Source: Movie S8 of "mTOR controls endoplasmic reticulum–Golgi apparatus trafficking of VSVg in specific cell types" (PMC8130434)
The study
The authors use the RUSH assay to follow a model secretory cargo, VSVg, in several living cell types, and test whether the kinase mTOR influences its transport between the endoplasmic reticulum (ER) and Golgi apparatus.

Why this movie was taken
It is the drug-treated example for primary human dermal fibroblasts, paired with an untreated control movie. Cells were electroporated with Str-Ii_VSVGwt-SBP-EGFP and given the mTOR inhibitor INK128 (300 nM) for 30 min before imaging. The signal (greyscale) is VSVg-EGFP, held by an ER hook until biotin, added at 0 min, frees it. No Golgi marker is shown. Single panel; spinning-disc maximum projections of z-stacks, one frame every 2 min, 0 to 88 min, 37 °C. No scale bar in the frames shown.

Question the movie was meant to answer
How does the distribution of VSVg-EGFP change over time after biotin in a fibroblast with mTOR inhibited?

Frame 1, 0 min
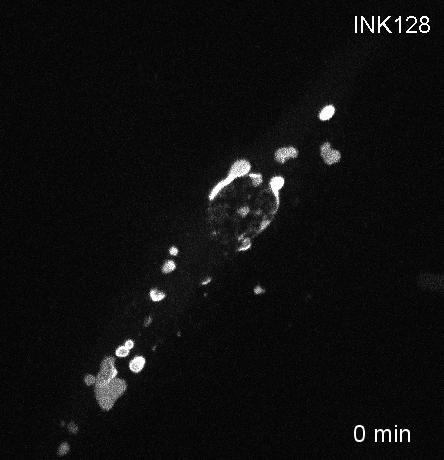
This is a single dermal fibroblast whose cargo is locked in its ER. VSVg is a transmembrane protein that normally folds in the ER, leaves at exit sites in COPII carriers, passes through the Golgi and reaches the plasma membrane. Here the invariant-chain hook carries streptavidin, which grips the SBP tag on VSVg-EGFP. Biotin outcompetes that grip and releases the cargo as a synchronized wave. mTOR couples nutrient and growth signals to synthesis and autophagy; after 30 min in INK128, the test is whether blocking it alters ER-to-Golgi traffic.

At biotin addition, VSVg-EGFP still appears retained. It marks stretches of a rim around the nucleus, as expected because the nuclear envelope is continuous with the ER, and no single juxtanuclear Golgi-like ribbon stands out. Yet the cargo does not fill a fine reticular network: most sits in large patches, some ring-like, along the cell's long axis, with thick swellings capping the rim. These are probably stacked or whorled ER membranes, which overexpressed or oligomerizing tagged membrane proteins can produce (PMC3618057). Dilated ER or autophagic compartments are alternatives that this single marker cannot exclude. The paired untreated fibroblast starts with the same nuclear rim and large patches, so the pattern does not depend on INK128 and more likely comes from expressing the hooked cargo.

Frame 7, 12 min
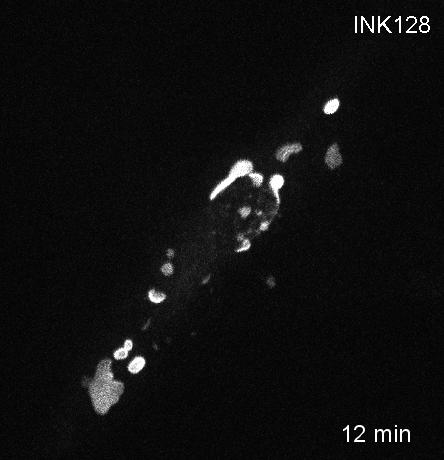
Biotin is probably now breaking the streptavidin-SBP bonds, and VSVg-EGFP is starting to leave its storage membranes, unevenly across the cell. The far-end patches fade first, nearly gone by about 8 min; small patches between there and the nucleus dim mainly from 8 to 12 min, along with the faint nuclear rim. Meanwhile a weak haze builds in the cytoplasm beside the nucleus, as expected if freed cargo spreads through the continuous ER network. Bleaching alone should not spare neighbouring patches so selectively.

This favours crosslinked ER stacks over autophagic compartments, since biotin would unzip membranes held together by the hook; the large distal patch also loses its bright internal fold and becomes more uniform. The thick perinuclear swellings barely change, although their near-saturated signal could hide some loss. No compact Golgi-like structure has appeared. VSVg in other RUSH cells often reaches the Golgi within 10–20 min, so this alone does not show an INK128 delay.

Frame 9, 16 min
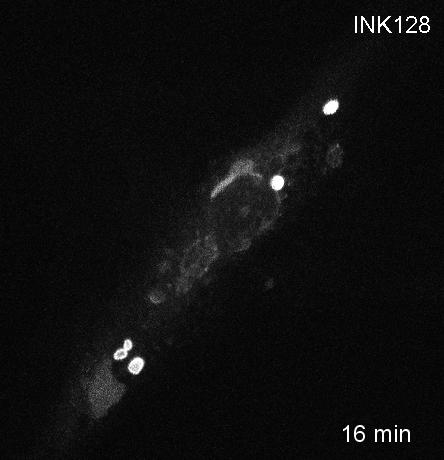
VSVg-EGFP is now released in bulk: most remaining stores collapse, and the cargo spreads through the cell's membranes. The small patches fade slowly until 14 min, then between 14 and 16 min the large swelling capping the nucleus dims sharply, as do the distal patches. At the same time the haze strengthens along the spindle and the nuclear rim evens out, so redistribution explains this better than bleaching. The abrupt collapse probably reflects multivalent crosslinks: stacks hold until biotin fills enough streptavidin sites, then come apart together.

A lacy, looped structure with a few puncta also emerges beside the nucleus, where the haze first gathered. It may be cargo reaching the Golgi, but dense ER would look similar without a marker.

Five compact bodies stay bright, including the sphere on the nuclear rim, whose attached strand dissolves. My stacked-ER reading therefore may not cover these; they could be tighter whorls, aggregates or autophagic compartments.

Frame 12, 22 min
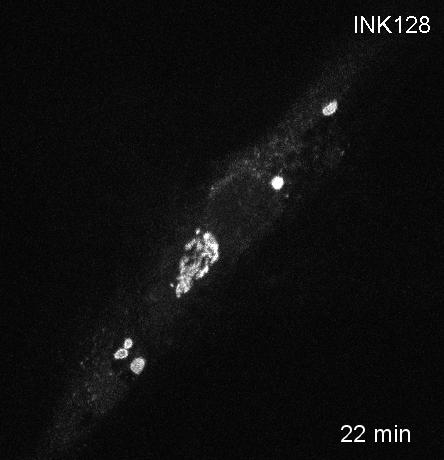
VSVg-EGFP is now leaving the ER and concentrating in what is almost certainly the Golgi, so INK128 has not blocked this step in this cell. The lacy structure beside the nucleus is already distinct at 18 min and brightens steadily to 22 min, resolving into a compact ribbon of short, twisted elements. Meanwhile the nuclear rim, the perinuclear cap and the large distal patch fade. This opposite change fits net transfer of cargo and settles my earlier doubt: dense ER should have emptied with the rest.

Fine puncta, which multiply at 16–18 min, lie in the cytoplasm on both sides of the nucleus and where the distal patch is dissolving. They are probably ER exit sites or carriers bound for the Golgi; 2 min sampling cannot show their direction.

The compact bodies, apart from the still-saturated sphere at the nucleus, now dim too. They may be slow-releasing stores rather than inert aggregates, though bleaching could contribute.

The Golgi of the paired untreated fibroblast fills along a similar curve, only about 2 min ahead. That is one frame interval in one cell per condition, and Golgi arrival after biotin varied strongly between HeLa cells carrying another RUSH cargo (PMC12708715), so it is not evidence of a drug effect.

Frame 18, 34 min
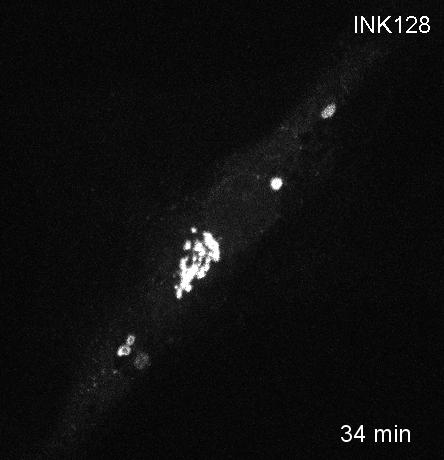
The Golgi is now collecting VSVg-EGFP faster than it exports it, and becomes the cell's dominant pool. Its ribbon brightens until about 28–30 min while the nuclear rim and surrounding ER haze fade and most of the fine puncta near the nucleus disappear, as expected when the ER runs low on cargo and fewer loaded exit sites or carriers remain. ER-to-Golgi transfer therefore proceeds well beyond its start with mTOR inhibited. From about 30 min the ribbon looks steady, but its signal is near saturation, so a true balance of import and export cannot be read. Its elements look chunkier and better separated, perhaps as cargo fills the cisternae.

No clear plasma-membrane outline or stream of post-Golgi carriers is visible yet; the few faint puncta left could be either kind of carrier.

The compact bodies behave differently: the largest of the distal trio fades steadily to a ghost, while its paired ring-shaped neighbours and the nuclear sphere persist. Because bleaching should affect neighbours alike, this favours separate stores releasing at their own rates.

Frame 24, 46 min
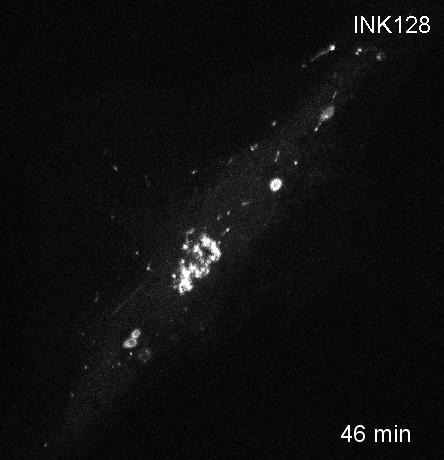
The Golgi is now exporting VSVg-EGFP, and export has begun to outpace supply. Thin threads first project from the ribbon's nuclear side at about 36–38 min. Bright carriers and puncta then multiply from about 5 at 34 min to about 30 at 42 min, scattered around the nucleus and along the cell body, with a few already close to both of its ends. Because they multiply while ER cargo is low and the ribbon is losing signal, most are probably post-Golgi carriers. The long streaks, one with a bright head near the narrow end beyond the nucleus at 46 min, fit tubules or carriers moving along microtubules, possibly smeared during z-stack acquisition. Several carriers lie outside the hazy, spindle-shaped cell body, in a thin lamella that holds little ER, so this fibroblast is broader and flatter than its ER suggests.

The ribbon looks frayed and gapped by 44–46 min, consistent with net emptying. The lamella has brightened only slightly and no sharp plasma-membrane outline stands out, so surface delivery is at most beginning. In this cell, INK128 blocks neither Golgi entry nor exit.

The nuclear sphere now shows a darker centre, suggesting that it is a shell of cargo-bearing membrane previously hidden by saturation.

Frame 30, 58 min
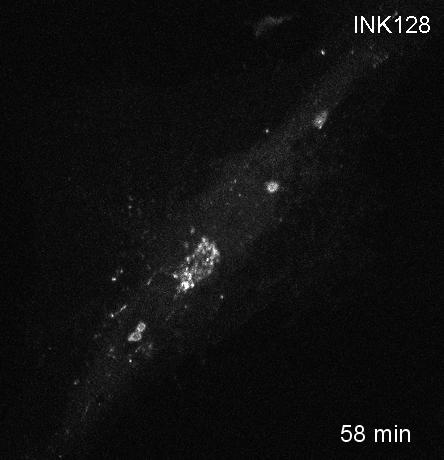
The Golgi continues to empty, and its cargo is now probably spreading into the cell surface. At 48 min straight tubules project from the ribbon, as expected when cargo-rich membrane is drawn out along microtubules before it detaches. The ribbon loses roughly 40% of its signal between 46 and 58 min, leaving a porous mesh of fine grains with its brightest remnant at the end away from the nucleus. Over the same minutes the thin lamella on both sides of the cell body brightens by a third to a half and its broad outline starts to show, while the cell's summed signal hardly changes. Cargo is therefore being redistributed rather than simply bleached or degraded, and the paired ring-shaped stores, which dim much less than the Golgi, support this.

Carrier numbers hold at about 25–30, so export is still brisk. Streaks recur along nearly the same line beside the paired rings, which could be a reused microtubule track; from 54 min a streak stays on this line, so it could instead be one lingering tubule.

At 58 min a hazy sheet appears beyond the lamella near the cell's narrow end. It may be a ruffle carrying surface VSVg, but one frame cannot establish delivery. The nuclear sphere also loses signal, so it is probably another slow-releasing store.

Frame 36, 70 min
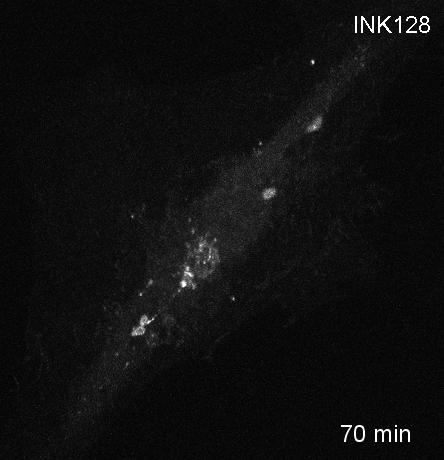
The Golgi has exported most of its VSVg-EGFP and little new cargo is replacing it. Its main ribbon dims steadily, fastest until about 64 min, to a faint mesh with sparse bright grains. Bright carriers stay frequent until 60 min and then fall from about 25 to about 10 by 66–70 min, as expected when the Golgi has little left to load. The remnant farthest from the nucleus keeps its cargo longer, perhaps because it is a trans-Golgi or recycling-endosome compartment; one marker cannot tell.

From this remnant a thin, beaded tubule reaches toward the paired rings at 60–62 min and forms a long curved strand by 64 min. By 66 min it is again a row of beads, and a short bright piece lies beside the rings from 68 min. This probably reflects tubule fission along a microtubule, but contact does not prove fusion. The streak beside the rings stays nearly in place until 64 min, as a lingering tubule would; by 66 min a streak lies clearly nearer the Golgi, so it either moved back or was replaced.

The hazy sheet is gone by 60 min. The thin lamella is now a faint, continuous sheet with a defined edge, crossed by fine wisps, and its brightening has slowed. This is what VSVg spread through the plasma membrane should look like.

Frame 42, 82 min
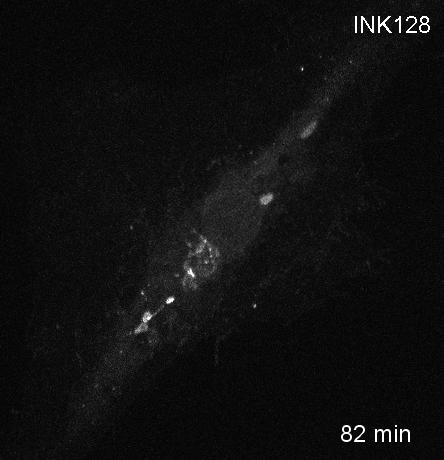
The Golgi's outflow has slowed to a trickle. Its mesh dims only slightly and still holds sparse VSVg-EGFP grains, while thin processes project from its nuclear side from about 76 min, so the remaining membrane is still tubulating.

The main export event is at the remnant farthest from the nucleus. A bright cargo-rich body separates from it between 70 and 72 min, moves toward the paired rings, then stalls partway from about 74 min. A fine thread joins it to the rings throughout, probably a membrane tubule lying along a microtubule; some of the earlier strand may have stayed continuous or re-formed. The upper ring looks more filled by 82 min, but overlap could explain that as well as cargo transfer.

The lamella holds its faint sheet of VSVg, and fine fibres cross it while short protrusions extend from its margin. Labelled protrusions and a defined edge point to cargo in the plasma membrane rather than in ER, which thins out before the margin. The paired untreated fibroblast develops similar peripheral fibres, so they are not specific to INK128.

The nuclear sphere holds its signal, while the store near the cell's narrow end keeps fading, so some cargo remains unexported even now.

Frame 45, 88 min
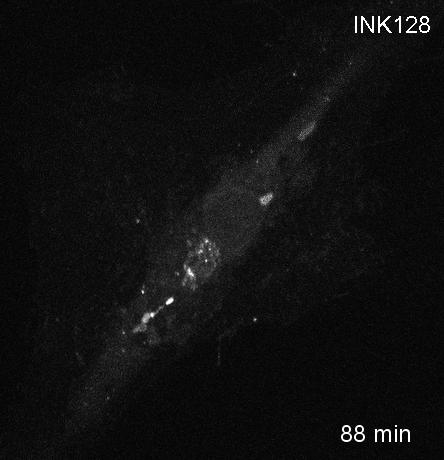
The Golgi is close to a low steady state: over these 6 min its mesh keeps roughly the same sparse VSVg-EGFP grains, and its nuclear-side processes are less evident by 88 min, so little cargo remains to draw into tubules.

The cargo body that left the far remnant is still parked. The thread joining it to the paired rings turns beaded, and a bright bead, against the upper ring at 86 min, sits just off it on the thread by 88 min while the ring becomes a plainer, dimmer body. Some of the brightness I read as ring filling was therefore probably an overlapping tubule or carrier, which weakens the case for cargo transfer. Beading may precede fission, but no break is visible.

The nuclear sphere persists, the store near the narrow end is almost gone, and the lamella keeps its sheet, edge and fibres. VSVg therefore entered and largely cleared the Golgi despite INK128. The Golgi's bright signal has fallen by about 80% since 34 min, yet the cell's summed signal is essentially unchanged, so most cargo was redistributed, probably to the surface, rather than bleached or destroyed. A surface stain would still be needed, since EGFP freed by proteolysis could add to the haze over the nucleus. The untreated partner's Golgi fell to half its peak about 8 min sooner, at 46 rather than 54 min, but single cells with near-saturated peaks cannot show a drug effect.

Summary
This dermal fibroblast moved one synchronized wave of VSVg-EGFP from ER to Golgi and on to the periphery, probably into the plasma membrane. At 0 min the streptavidin hook held cargo in the nuclear rim and in large patches, probably crosslinked ER stacks. Biotin released it unevenly: patches at one end of the cell were nearly gone by 8 min and most stores collapsed by 14–16 min, as haze spread along the cell body. A lacy juxtanuclear structure appeared at 16 min and became a Golgi-like ribbon by 18–22 min, while the rim and remaining large patches dimmed. The Golgi was the dominant pool by 28–30 min, though near-saturated signal hides its true peak. Thin processes left it from 36–38 min, about 30 carriers were scattered toward both ends by 42 min, and the ribbon dimmed strongly between 46 and 64 min. Meanwhile a broad, thin lamella brightened from about 46 min into a faint sheet with a defined edge and labelled protrusions, while the cell's summed signal barely changed. Carriers became few after 60 min. From 70 to 88 min a faint mesh remained, and a cargo-rich body left the ribbon's far end and stalled. Several compact stores emptied slowly, some never completely.

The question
VSVg-EGFP goes from rim and patches (0 min) to dispersed ER-like haze (16 min), a compact Golgi-like ribbon (18–34 min), scattered carriers (42–60 min) and a depleted mesh with a faint labelled lamella (70–88 min). The movie answers the descriptive question clearly for this cell. For mTOR, INK128 did not block Golgi entry or exit. The paired untreated fibroblast begins with similar patches and follows the same sequence: its Golgi reaches half its peak at about 18 min rather than 20, peaks at 28 rather than 30, and falls back to half at 46 rather than 54. No effect on entry is evident and slower export is possible, but one cell per condition with near-saturated peaks cannot separate a drug effect from cell-to-cell variation; Golgi timing after biotin varies widely in other RUSH cells (PMC12708715). Nothing here confirms that mTOR was inhibited. The Golgi is identified by shape and position, and surface delivery is inferred from the lamella's edge and protrusions without a surface stain.

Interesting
1. Stores release on different schedules. Most collapse by 16 min, yet the nuclear sphere, paired rings and a body near the cell's narrow end persist for over an hour. The untreated cell also has stores that outlast the rest, so this does not need INK128. Differences in crosslinking or continuity with the ER could explain it; autophagic compartments are possible. The difference is clear, the cause uncertain. Test with an ER marker, LC3, FRAP and correlative electron microscopy, with and without INK128.

2. The ribbon's far end keeps cargo longest, then sheds a body (70–72 min) that parks on a thread reaching the paired rings until 88 min. It could be trans-Golgi or endosomal membrane on a microtubule. I am confident of the movement, not of its identity or any cargo transfer. Test with TGN46, Rab11 and microtubule markers, faster imaging and nocodazole.

3. As the Golgi loses about 80% of its bright signal, the lamella and other diffuse signal rise enough to keep the total nearly constant, and fine fibres and marginal protrusions become labelled. This favours delivery to the plasma membrane over bleaching or degradation, with moderate confidence because projections and saturation limit the accounting. Test with antibody against the VSVg ectodomain on unpermeabilized cells, or TIRF imaging.

